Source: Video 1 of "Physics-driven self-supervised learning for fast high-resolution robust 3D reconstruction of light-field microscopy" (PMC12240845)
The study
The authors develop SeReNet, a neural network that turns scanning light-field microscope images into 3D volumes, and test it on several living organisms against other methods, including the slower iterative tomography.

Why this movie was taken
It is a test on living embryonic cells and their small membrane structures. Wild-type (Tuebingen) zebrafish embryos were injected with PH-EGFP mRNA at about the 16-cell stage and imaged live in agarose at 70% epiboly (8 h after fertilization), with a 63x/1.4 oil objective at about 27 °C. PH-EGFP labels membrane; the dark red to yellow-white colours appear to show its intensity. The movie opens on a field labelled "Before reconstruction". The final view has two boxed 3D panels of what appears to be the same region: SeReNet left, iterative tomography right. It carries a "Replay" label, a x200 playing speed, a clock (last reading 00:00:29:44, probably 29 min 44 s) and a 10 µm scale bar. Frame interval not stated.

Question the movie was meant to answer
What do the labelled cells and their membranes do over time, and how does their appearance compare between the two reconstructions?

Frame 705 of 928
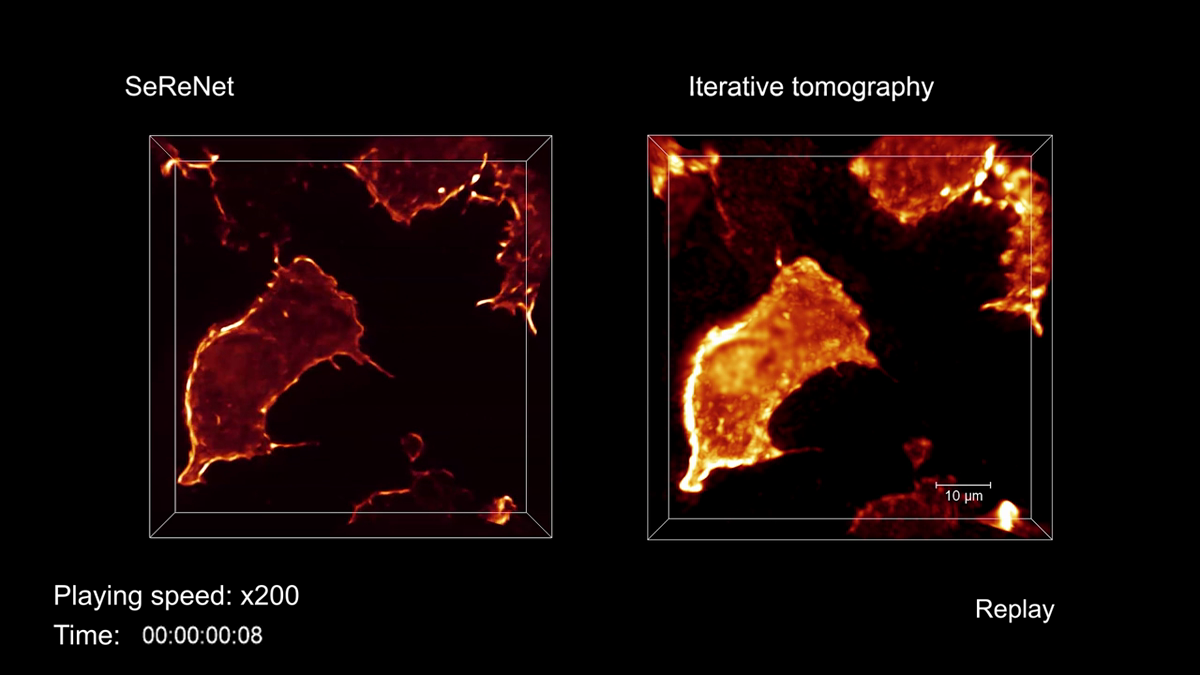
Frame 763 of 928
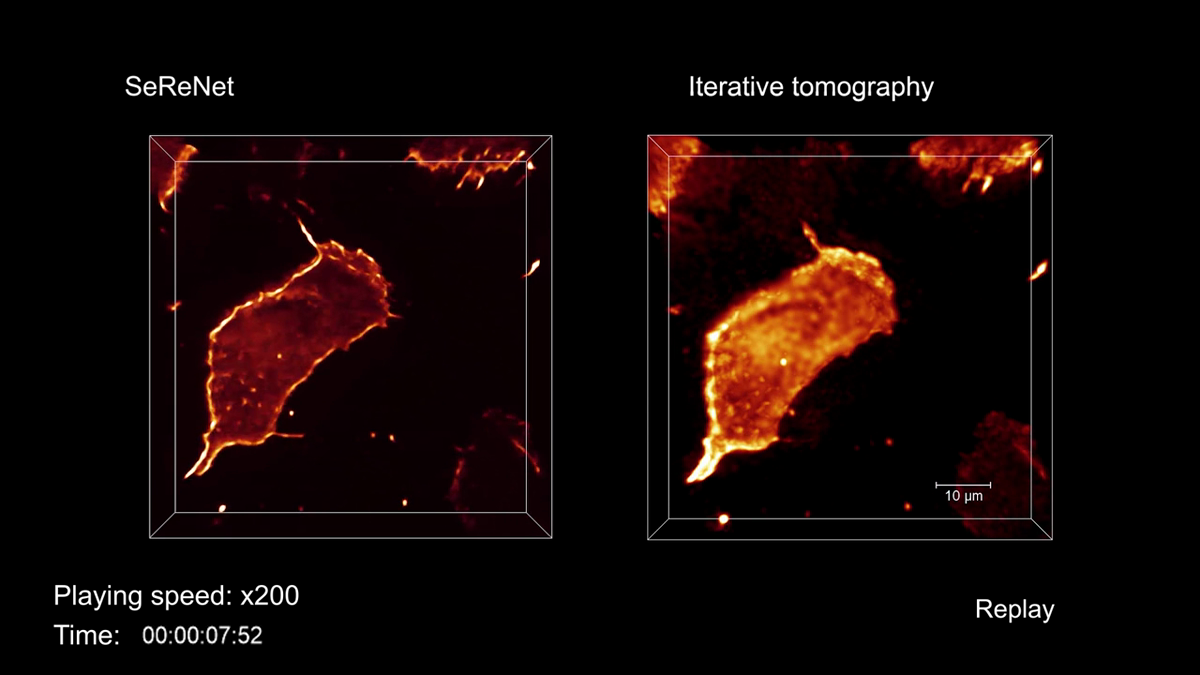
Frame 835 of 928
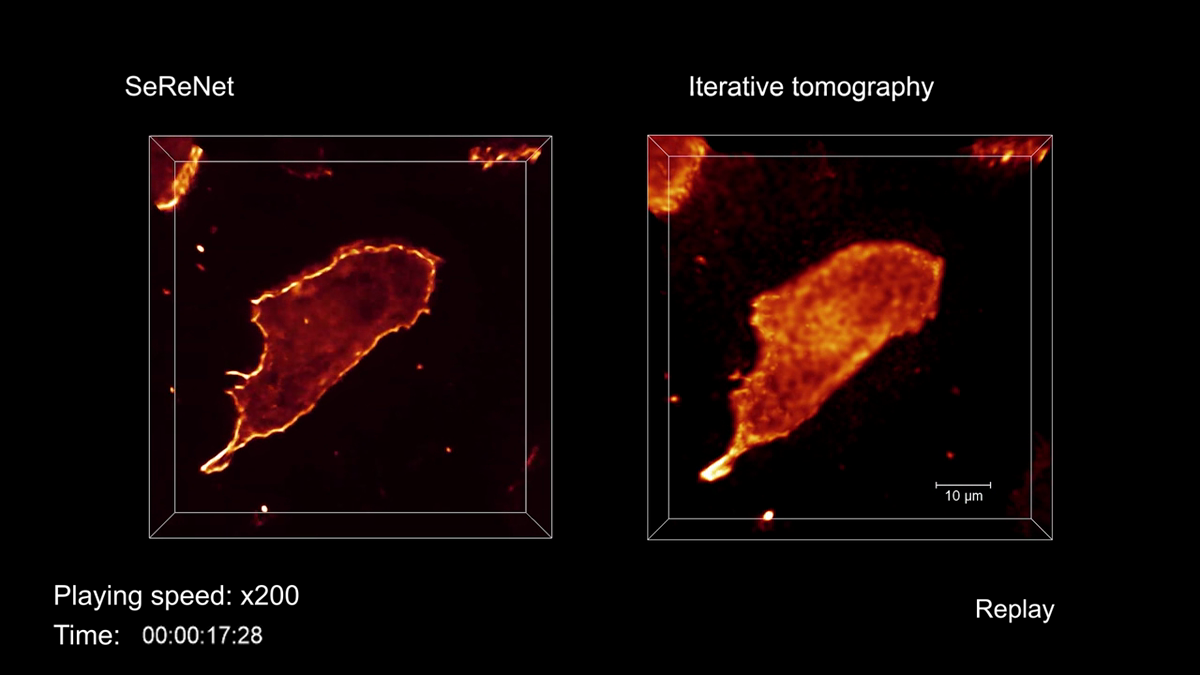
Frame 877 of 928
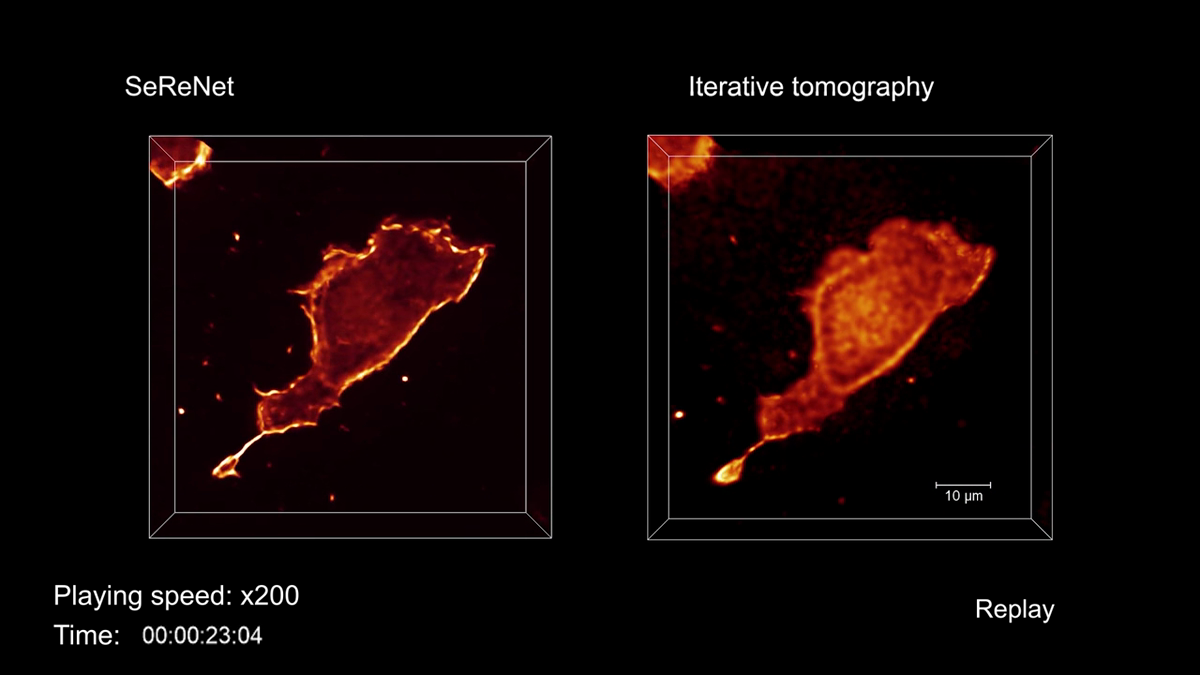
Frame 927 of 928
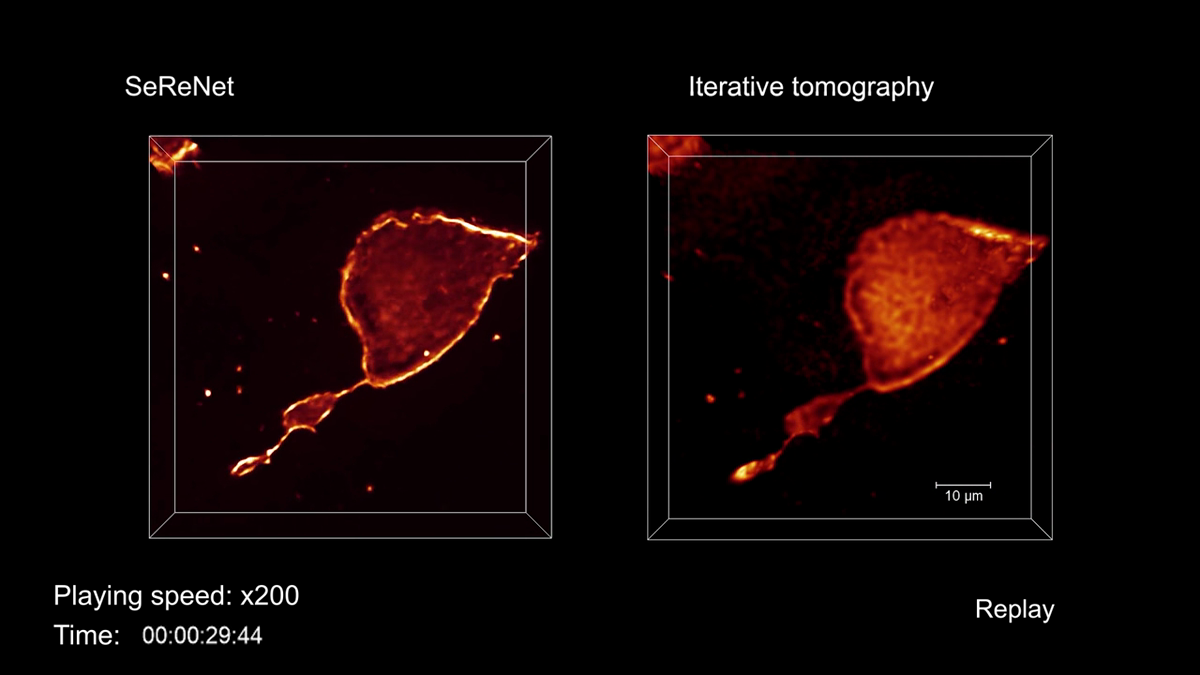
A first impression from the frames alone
The rear is constricted twice in succession, leaving a chain of compartments. Seen: the strand behind the body thins to a thread by about 21 min. A second neck, ahead of the former broad rear, then collapses to a thread by about 29 min, giving the order bulb, thread, swelling, thread, body. Inference: the constriction site may step forward as each adhesive segment is outpaced, so the cell may shed its rear in portions, including cytoplasm. One cell and two events cannot establish a repeating process, and nothing detaches.

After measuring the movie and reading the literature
A crawling embryo cell's tail necks down twice
As one zebrafish embryo cell moves off, its tail thins to a thread at one point and six to nine minutes later at a second point nearer the body, leaving two swellings in a row that the source paper already shows and calls two migrasomes.

The cause could not be tested: the movie has one membrane marker, one cell that can be followed, and an end point moments after the second neck closes. What follows is 1 of 1 cell and two necks.

The description is right. As the cell moves up and to the right, the strand ahead of its terminal bulb thins from 2.5 µm at 16 min to about 1 µm by 21 min (23 min in tomography) and stays a thread. A second waist appears behind the main body, narrows slowly to about 2.8 µm at 28.4 min, then closes to about 0.9 µm by 29.5 min. The final order is bulb, thread, swelling, thread, body. Iterative tomography gives nearly the same widths and a differently trained network shows the same chain. These share raw data, so they exclude an invention by the network, not every optical error. Nothing detaches.

The interpretation is only partly supported. The swelling is not a fixed portion cut off whole: in a window that moves with its rear edge, projected area falls from about 84-88 to 50-51 µm² between 23 and 29.5 min, in both reconstructions, and is nearly level only after about 27.5 min. Forward emptying into the body is the simplest inference, but projected area is not volume and the early boundary is not sharp. Nor is the rear firmly stuck. Its edge advances 7.5 µm while the cell's centroid advances 14 µm; it lags rather than stays. By eye, the second neck forms at the curved rear margin of the thick body, which tomography shows inside the outline minutes earlier, and side views show a deep body and a shallow tail. A body withdrawing from a thin, lagging tail therefore explains the second neck without an active constriction stepping forward.

The source paper already shows the outcome. It speaks of 'two migrasomes from an embryonic cell in different ways' and marks both swellings in Fig. 3a; the movie labels only the bulb. It states n = 6 experiments for this figure without showing the others. What I did not find in the passages and figures read is the time course: a delay of six to nine minutes between necks, slow-then-fast closure and the loss of area.

The two other movies opened, in other species, do not repeat it; Dictyostelium trails end as rows of vesicles. Migrasomes are typically about 2 µm and grow on thin fibres. This swelling is about 6 µm wide and remains from a broad tail, so the name needs a tetraspanin marker. The event is real and well seen, with low novelty.

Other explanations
1. A constriction that actively steps forward and sheds the rear in portions. For: fast final closure (2.7 to 0.9 µm in 1.1 min) and a nearly level swelling area after about 27.5 min. Against: no detachment, one cell, two necks; neck 2 lies at the body margin; the compartment loses area first. Needs myosin or ESCRT tests, not available. About 15%.
2. Pearling of a membrane tube. For: alternating swellings and threads. Against: the swelling is the shrinking remnant of a tail about 10 µm wide, not a bulge growing on a tube. About 5%.
3. Projection or reconstruction artefact, or the tail turning out of plane. Against: both reconstructions and a second training set show the chain and xz views show no tail diving away. But all share the same raw data, and the movie's own 3D rotation (22:55) precedes closure of neck 2. About 10%, mostly for exact widths and area loss rather than the chain.

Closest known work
Nearest: PMC12240845 (source, opened at passages and figures): same cell, same chain, called two migrasomes; left as new is only the time course (order and delay of the two necks, slow-then-fast closure, area loss) in 1 cell.
PMC11473597 (review, opened at passages): ~2 µm migrasomes at tips or junctions of retraction fibres, made by mesendodermal cells in zebrafish gastrulae; 50-250 nm retractosomes as beads on a string. Here the second swelling is larger and comes from a broad tail.
PMC9950420 (opened at passages): swellings on retraction fibres; tension-driven pearling in model tubes. Here a broad tail narrows.
PMC11900186 (opened at passages): tension-driven bulging in branched tubes ~100 nm thick; different scale.
PMC11994454 (opened at passages): migrasomes and retractosomes in mouse organs; no such tail event in those passages.
PMC7806483 (search opening only): trails left by neutrophils.
Jiang 2019 (zebrafish gastrula migrasomes): known only as cited in PMC11473597; not opened.

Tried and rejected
Width maps along the tail failed in tomography where the dim thread split the mask; replaced by fixed-axis profiles. An early scale-bar reading caught a box line; corrected. My first account said the swelling stays nearly in place and its area levels off at 26 min; a check went against both and I corrected them. Panel brightness was not used to judge cytoplasm, since display scaling and fading are unknown. The opening field was checked for the same chain in other cells; none seen, but it is one time point. Searches for shed rear fragments gave nothing closer in their top hits. Reporting Summary text could not be extracted, so its page 2 was viewed.

